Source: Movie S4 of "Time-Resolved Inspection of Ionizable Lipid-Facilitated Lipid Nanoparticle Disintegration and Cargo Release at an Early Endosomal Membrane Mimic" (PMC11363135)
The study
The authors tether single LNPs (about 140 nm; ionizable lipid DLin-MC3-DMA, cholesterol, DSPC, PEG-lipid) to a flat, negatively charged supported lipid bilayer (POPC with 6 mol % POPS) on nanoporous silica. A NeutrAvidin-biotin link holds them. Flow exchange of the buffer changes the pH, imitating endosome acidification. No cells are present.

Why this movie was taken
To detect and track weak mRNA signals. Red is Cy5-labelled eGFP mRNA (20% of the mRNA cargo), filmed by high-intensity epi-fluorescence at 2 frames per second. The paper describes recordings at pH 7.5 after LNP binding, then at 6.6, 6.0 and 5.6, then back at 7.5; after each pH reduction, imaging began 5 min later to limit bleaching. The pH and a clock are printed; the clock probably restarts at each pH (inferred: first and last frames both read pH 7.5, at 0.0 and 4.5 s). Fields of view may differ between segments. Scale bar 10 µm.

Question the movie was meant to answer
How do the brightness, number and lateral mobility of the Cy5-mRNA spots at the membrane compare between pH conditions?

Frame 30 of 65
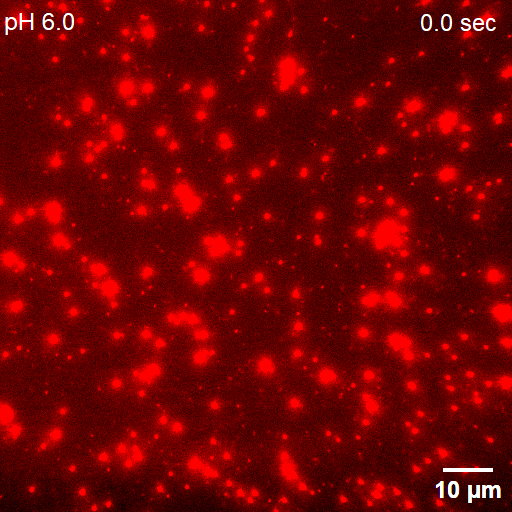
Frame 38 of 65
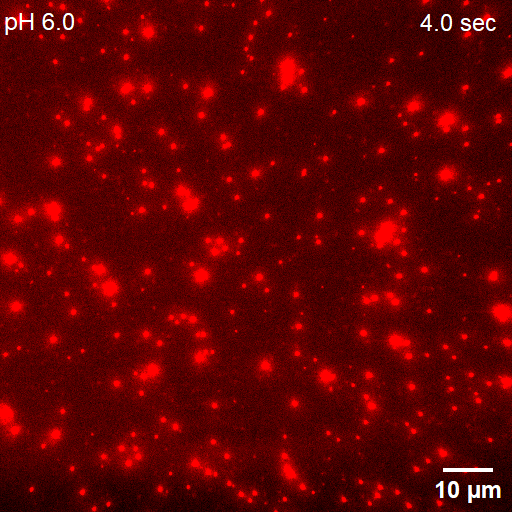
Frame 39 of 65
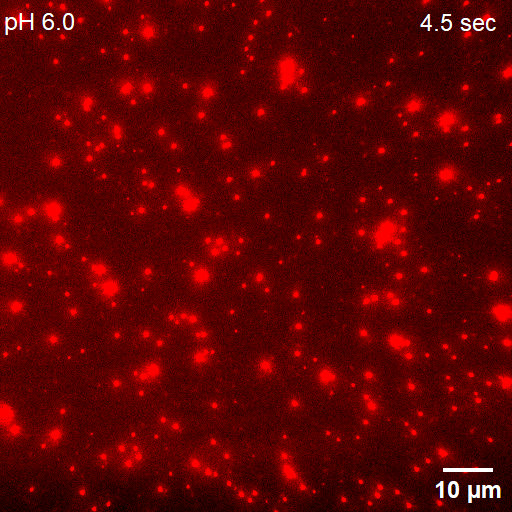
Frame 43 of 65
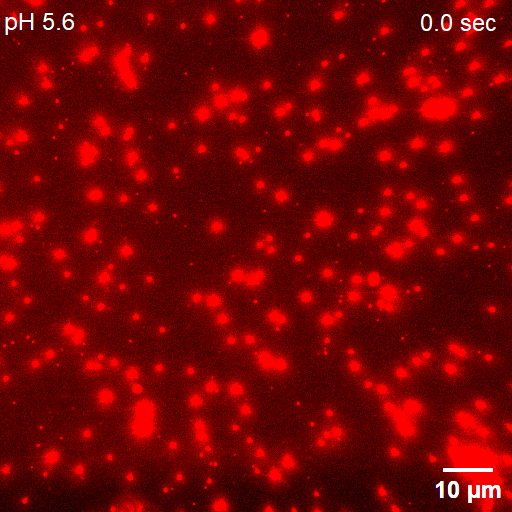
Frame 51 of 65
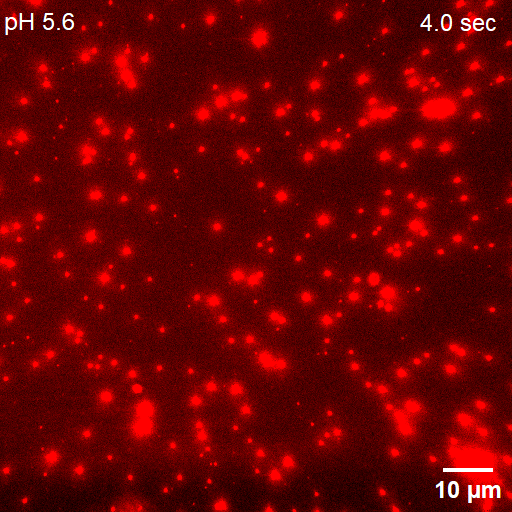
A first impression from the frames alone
Mobility of the weak mRNA signals depends on pH non-monotonically: mobile at 6.0, mostly fixed at 5.6, mobile again at 7.5. Frames, as measured in the notes: about half of the faint specks followed for 2 s or more wander at pH 6.0 (frames 30-39) and after reversal (56-65), at very roughly 0.15-0.2 µm²/s. Only one of 28 does so at pH 5.6 (43-52). Well-separated specks at the start of these recordings numbered about 124, 46 and 104. A one-way 'acid releases mRNA' account predicts neither the freezing at 5.6 nor the recovery. Inference: mRNA released by about pH 6.0 rides on fluid lipid. Nearly full protonation of MC3 then pins it through multivalent mRNA-MC3-POPS contacts, or condenses or hides it, and neutralization loosens the contacts. Caveat: there is one field per pH, so local bilayer fluidity could differ.

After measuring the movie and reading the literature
Wandering mRNA specks nearly vanish at pH 5.6
In one field per pH, faint mRNA spots wander on the model membrane at pH 6.0 and again after return to pH 7.5, but only 1 of 52 tracked spots wanders at pH 5.6; the paper already plots and discusses this, and whether the wanderers were pinned, lost or never present in that field is untested.

What cannot be tested comes first. Each pH is a different field, so no mRNA is followed from pH 6.0 to 5.6, and there is no replicate field or lipid-mobility measurement in the movie. Cause is therefore inferred.

What is seen: when LNPs fuse with the model endosomal membrane, faint Cy5-mRNA specks stay on the bilayer. In tracks of at least 2 s, 28 of 73 were mobile at 6.0, 1 of 52 at 5.6 and 17 of 76 at reversal. Without linking, the fraction still in place after 2 s is 0.36, 0.83 and 0.51 against chance of about 0.01. All quadrants of each field agree, drift is at most 0.1 px, and synthetic mobile specks added to the 5.6 frames are found. The observation is confirmed, though its fractions and D are rough.

The explanation is mixed. Total fixed specks hardly change (46, 52, 56 per frame) while non-persistent ones go 56, 8, 47, which suggested loss. A check by brightness went partly against that: among the dimmest specks, fixed ones rise from 1.56 to 3.70 per 1000 µm², about 43% of the loss of mobile ones. Injected fixed and mobile specks of equal brightness are detected equally often, so the remaining deficit is not misclassification, though the dimmest are detected poorly. So some mRNA is probably held fast and more is missing: lost, hidden in bright sites, or never released in that field. The last is a real worry, because the 5.6 field has more bright objects than the 6.0 field (147 against 125) although fusion only continues at 5.6 (Fig 1).

Movie S5 supports pH-dependent holding in one field on a BMP membrane: persistent specks fall from 85.8 to 11.7 per frame and non-persistent ones rise from 13.2 to 43.3 around frame 21, with spot width and green signal unchanged. The paper describes this as the change from acid to pH 7.5. It is one field, at a lower pH than 5.6.

The finding is in the source paper. Fig 3d-f plots it, and the text reports fewer and slower single mRNAs at 5.6, attributed to release as POPS loses charge, and faster ones at reversal, attributed to fewer contact points. The nearest other paper opened, PMC9798854, reports mRNA remaining after reversal but not its mobility. What is left is a per-area count hinting that release alone does not explain pH 5.6. Repeated cycling in one field with a lipid dye would decide. The low interest score reflects that the pattern is already published.

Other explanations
1. Pinning alone (the reader's idea). For: a check rise in dim fixed specks, a check same-field switch, larger slow share in Fig 3e. Against: accounts for about 43% of the dim loss unless the rest is hidden under bright spots. About 12%.
2. Release alone, as the paper says for 5.6 (POPS loses charge). For: net fall in count. Against: dim fixed specks more than double. About 10%.
3. Field difference. For: 147 bright blobs at 5.6 against 125 at 6.0 and 127 at reversal, although Fig 1e-f says fusion only continues at 5.6, by about 7% more, so that field fused less than average. Against: quadrants agree, but they belong to one field. About 18%.
4. General loss of bilayer fluidity. For: paper warns that diffusivity may change. Against: lipid diffusivity rose slightly with falling pH on the group's bare bilayer, though so did the immobile fraction. Untested here. About 4%.
5. Focus, drift, detection or bleaching. Against: a check drift, a check widths, checks injections. About 1%.

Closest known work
PMC11363135 (opened): the source; same data and pattern, with contact loosening at reversal. Differs by explaining 5.6 through release. Left over: the per-area count of fixed and mobile dim specks, from one field per pH.
PMC9798854 (passages opened): same group; about 50% of Cy5-mRNA remained visible after stepwise pH reversal, mRNA was not seen to diffuse into the bilayer (attributed to MC3-mRNA attraction), lipid diffusivity slightly higher at low pH. No single-mRNA mobility by pH.
PMC12673520 (passages opened): same group; whole tethered LNPs slow down as pH falls; not released mRNA.
PMC10217107 (abstract only): simulated DNA segments on charged bilayers; no pH cycle.

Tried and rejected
My first reading, that mobile specks vanish with almost no gain in fixed ones, rested on totals (45.7 to 51.6); splitting by brightness went against it, so it is narrowed. Drift, focus, lost detectability, one odd corner and chance matching rejected as causes. Exact D not used (linking-dependent). Movie S3 as a control: no faint mRNA specks.

